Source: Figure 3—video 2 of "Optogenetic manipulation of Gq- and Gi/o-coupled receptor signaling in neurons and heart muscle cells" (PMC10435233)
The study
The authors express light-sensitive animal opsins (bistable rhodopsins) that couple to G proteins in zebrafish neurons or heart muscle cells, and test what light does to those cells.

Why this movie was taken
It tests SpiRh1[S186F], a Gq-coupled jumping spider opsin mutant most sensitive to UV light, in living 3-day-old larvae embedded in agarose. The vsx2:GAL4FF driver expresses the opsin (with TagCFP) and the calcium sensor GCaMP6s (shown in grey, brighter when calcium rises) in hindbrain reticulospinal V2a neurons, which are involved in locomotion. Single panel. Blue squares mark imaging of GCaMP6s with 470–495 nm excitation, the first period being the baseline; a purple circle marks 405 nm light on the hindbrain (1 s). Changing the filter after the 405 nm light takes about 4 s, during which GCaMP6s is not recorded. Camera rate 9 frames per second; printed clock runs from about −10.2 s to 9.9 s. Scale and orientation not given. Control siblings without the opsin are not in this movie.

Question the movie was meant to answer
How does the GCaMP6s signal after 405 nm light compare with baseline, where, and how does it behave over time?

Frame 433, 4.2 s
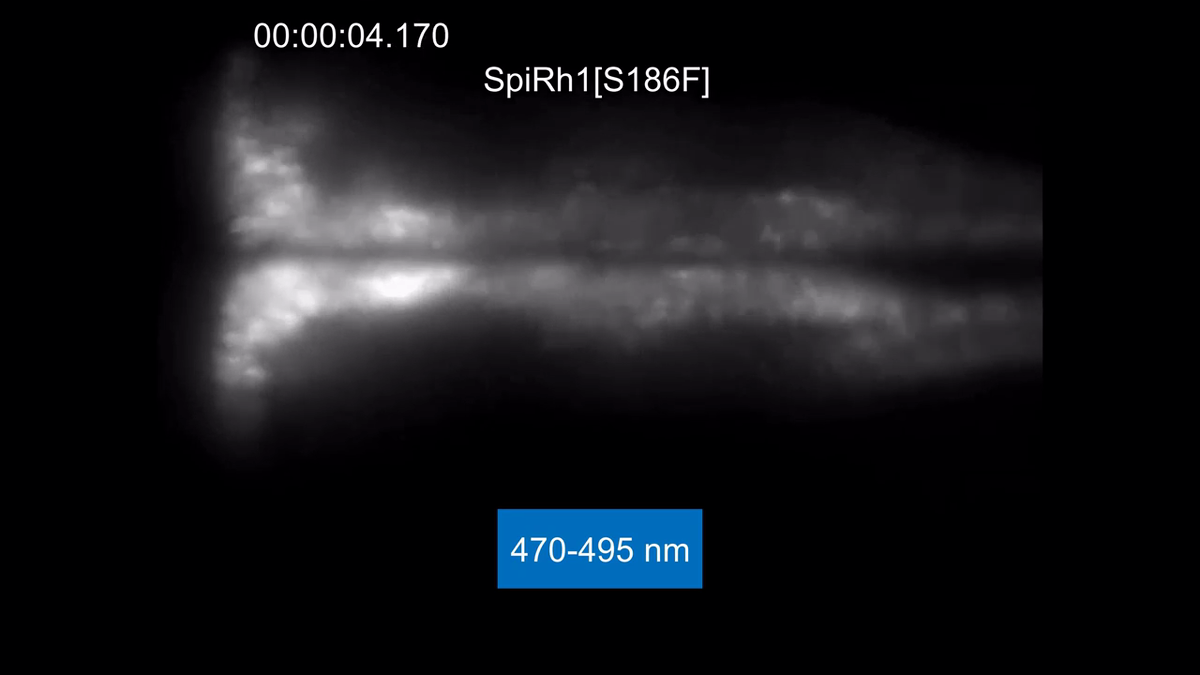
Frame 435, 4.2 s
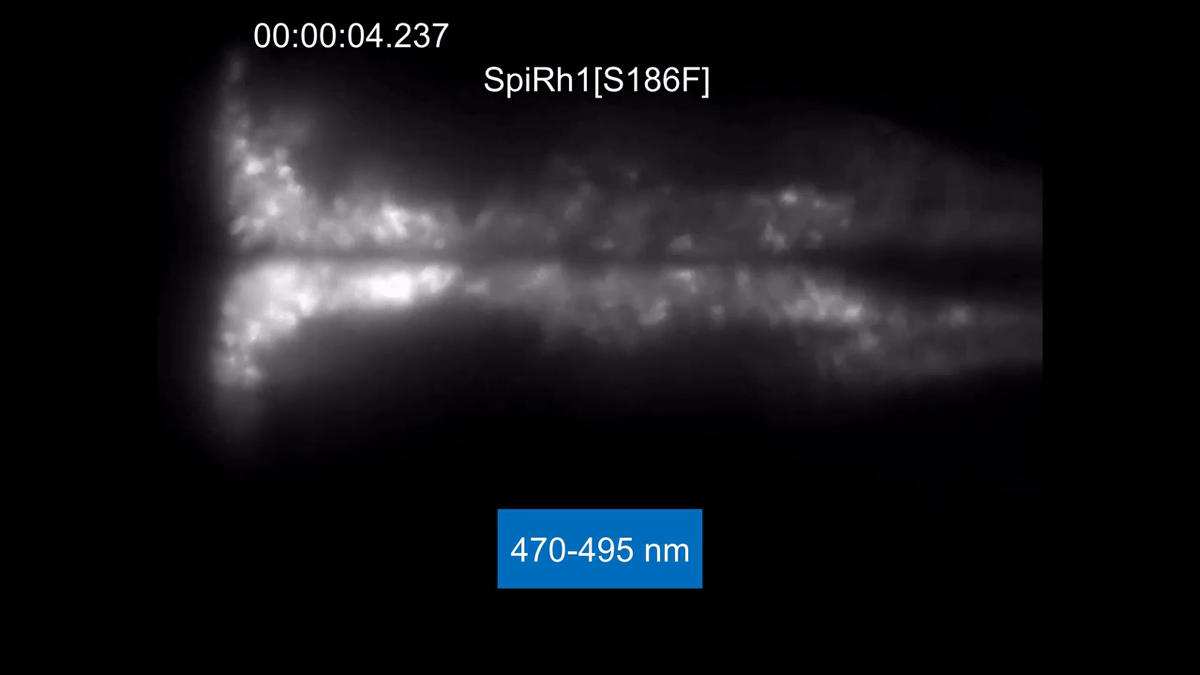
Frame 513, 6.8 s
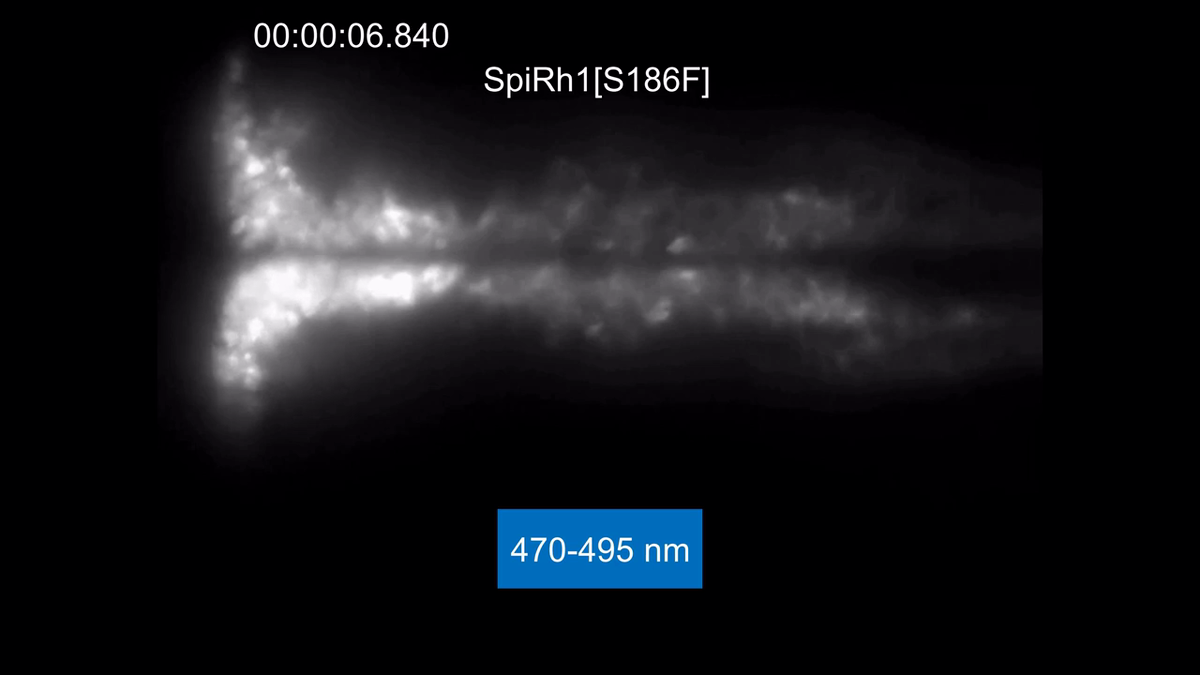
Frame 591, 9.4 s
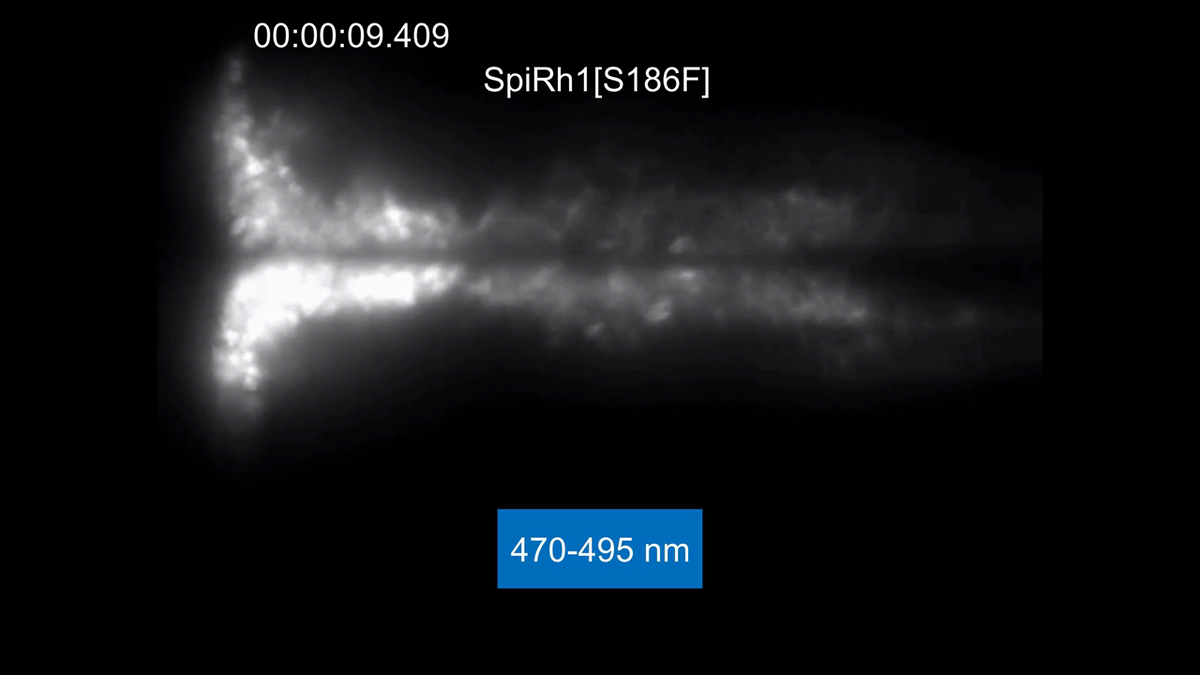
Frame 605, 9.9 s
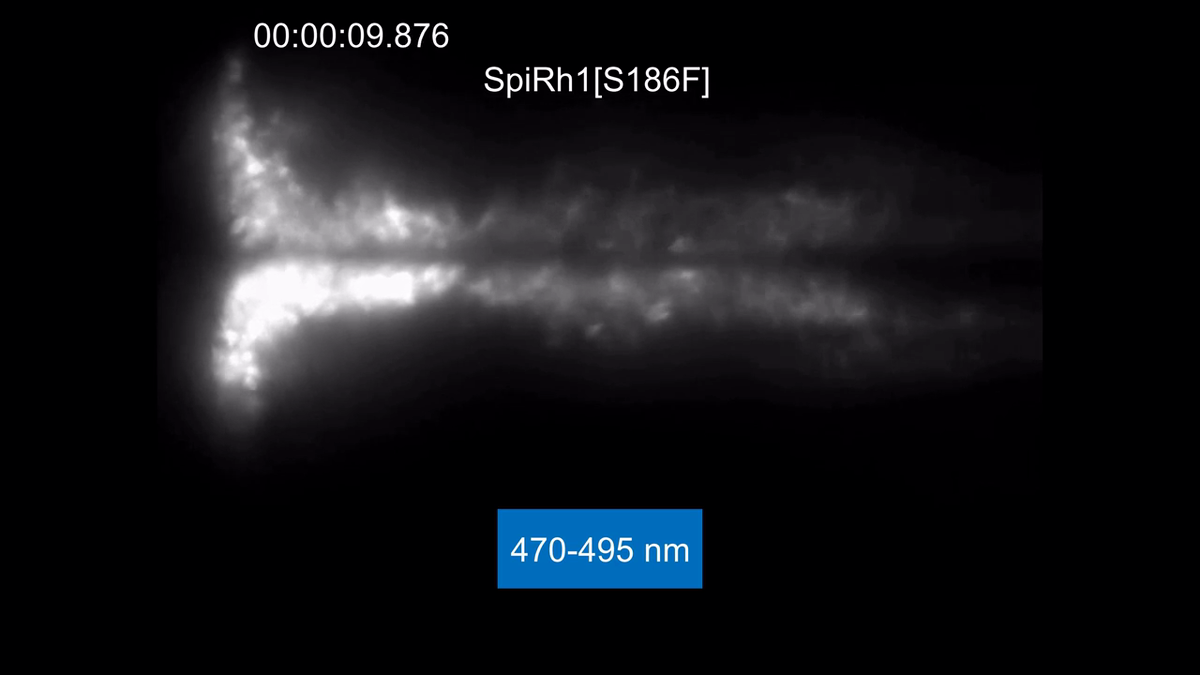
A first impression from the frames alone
Calcium separates into a sustained hindbrain component and a transient caudal component. Frames: up to about 4.2 s nearly all regions rise together. From 4.2 to 6.8 s the arms gain about 15-25% while the far columns lose about 40% and the distal patches about 15-25%, with the tissue still. Stronger illumination or bleaching cannot move the two ends in opposite directions, and the caudal loss far exceeds the baseline sag there. Inference: lasting Gq signalling where the 405 nm light was aimed, plus brief bursts that reach descending axons or caudal neurons. Slow focal tilt or different calcium clearance remain possible.

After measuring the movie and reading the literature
Hindbrain calcium keeps rising while caudal calcium fades
In one recording from one zebrafish larva, calcium at the front of the hindbrain kept rising for seconds after a violet flash switched on a spider light receptor, while calcium towards the spinal cord faded.

What is missing comes first. No opsin-free sibling movie, depth information, moved light spot or pharmacology is available, so the cause cannot be tested here. What follows is one trial in one larva.

The separation itself is real. From 4.2 to 6.8 s the rostral arms gain 18-24%, while the far caudal columns lose 44-45% and the distal patches 18-35%. The reader said the tissue was still; it was not, because caudal tissue slides back 3-4 pixels until about 6 s. After 6.2 s it is still to 0.25 pixel, and the split goes on: far columns lose another 35-37%, arms gain 9-23%. In that still window 12 of 13 bright spots in the arms rise and 37 of 37 caudal spots fall. Saturation works against the rise; clipped black level exaggerates the caudal loss; a pure focal tilt remains possible.

It is not a clean division. Signal change grades along the body, and the sides differ. After 6.2 s the upper cluster declines (1 of 24 spots rises) while the lower cluster rises (14 of 17), and middle spots fall on one side but mostly rise on the other. Only the arms rise on both sides.

Timing gives partial support for a burst component. Caudal signal steps up at 2 of 2 body jerks and decays with a time constant near 2 s, compatible with GCaMP6s. But it also rises by 16-29% between the jerks, so movement does not explain all of it. In the SpiRh1 movie, 3 of 3 caudal peaks follow movement; afterwards rostral bins keep 32-43% of their baseline-subtracted signal and caudal bins 5-14%. That repeats the graded caudal fade, not the rostral rise, and every bin there decays.

The best account is a mostly burst-like signal that fades caudally plus a slow rise weighted to the arms. Direct Gq signalling is a plausible source of the slow part, since the same opsin raises calcium for tens of seconds in cultured cells (Figure 1C), but persistent firing fits too. That it marks the 405 nm spot is unsupported: the spot is not shown, and the SpiRh1 movie fades caudally without one. Caudal light may include muscle or skin.

The paper averages one ROI from hindbrain to spinal cord; Figure 3G stops near 6 s of the movie clock, and both Figure 3 supplements show locomotion only. Regional differences among V2a neurons during swimming are known (PMC10545542). What is left as new is the opposite late trend at the two ends after a Gq pulse, seen fully once.

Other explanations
1. One shared burst with graded decay from different expression, clearance or buffering. For: video 1 fits it well (all bins decay, graded retention); cluster and middle in the main movie mostly fit. Against: 12 of 13 arm spots rise further with tissue still. About 20% for all but the arms' rise; about 8% alone.
2. Focus or motion. For: 3-4 px caudal slide to about 6 s; baseline pose differs by 11-15 px; left-right asymmetry would suit a tilt. Against: split continues for 3.5 s with <=0.25 px shift. Pure z tilt not excluded. About 12%.
3. Caudal muscle or skin signal. For: body edges flash with movement in video 1. Against: discrete cell-like spots also flash. About 20% for a substantial share; changes the meaning, not the split.
4. Imaging light (470-495 nm) driving or reversing the opsin, or sensor recovery. Figure 3G control traces rise slightly (about -0.15 to -0.09), a whole-ROI value, so a rostral share is not excluded. The top arm's late gain (9%) is of similar size; the bottom arm's (23%) is larger. About 12%.
5. Swim-recruited persistent hindbrain firing rather than direct Gq: not separable; about 25%, overlaps with the main account.
6. Bleaching or lamp change alone: excluded by opposite directions; about 1%.

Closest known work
Nearest opened: PMC10545542 (passages): brainstem V2a calcium imaging in larval zebrafish; regions differ in role, and medullary V2a neurons have sustained activity during forward swimming. Same: cell class, regional differences. Differs: electrical MLR stimulation, no Gq opsin. Left as new: opposite late trends of rostral arms and caudal columns after a Gq pulse, in one trial.
PMC10435233 (source, opened): same movie, whole-ROI average only.
PMC10435232 (companion, opened at GCaMP passages): other opsins in these neurons; calcium passages returned concern the heart.
Not opened, search results only: PMC8966775, PMC8970435 (fictive swimming in larval zebrafish, relevance to movement-linked spinal signals is a lead); PMC12025099 (abstract: transient against sustained mGlu5 calcium in striatal neurons).

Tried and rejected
First ROI set had the wrong midline, discarded; first registration failed, rerun. Rejected: strict two-block split; 'tissue still' for 4.2-6 s; a rise across the whole cluster on both sides (top cluster falls after 6.2 s); caudal signal as movement-only (it rises between jerks); strong rostral plateau in video 1 (58-72% of peak raw, 32-43% after baseline subtraction in the rostral bins); matching the sustained zone to the 405 nm spot. Fits to the 0.1-1.3 s fall were unstable and not used. Six literature searches found no report of the split; not exhaustive.

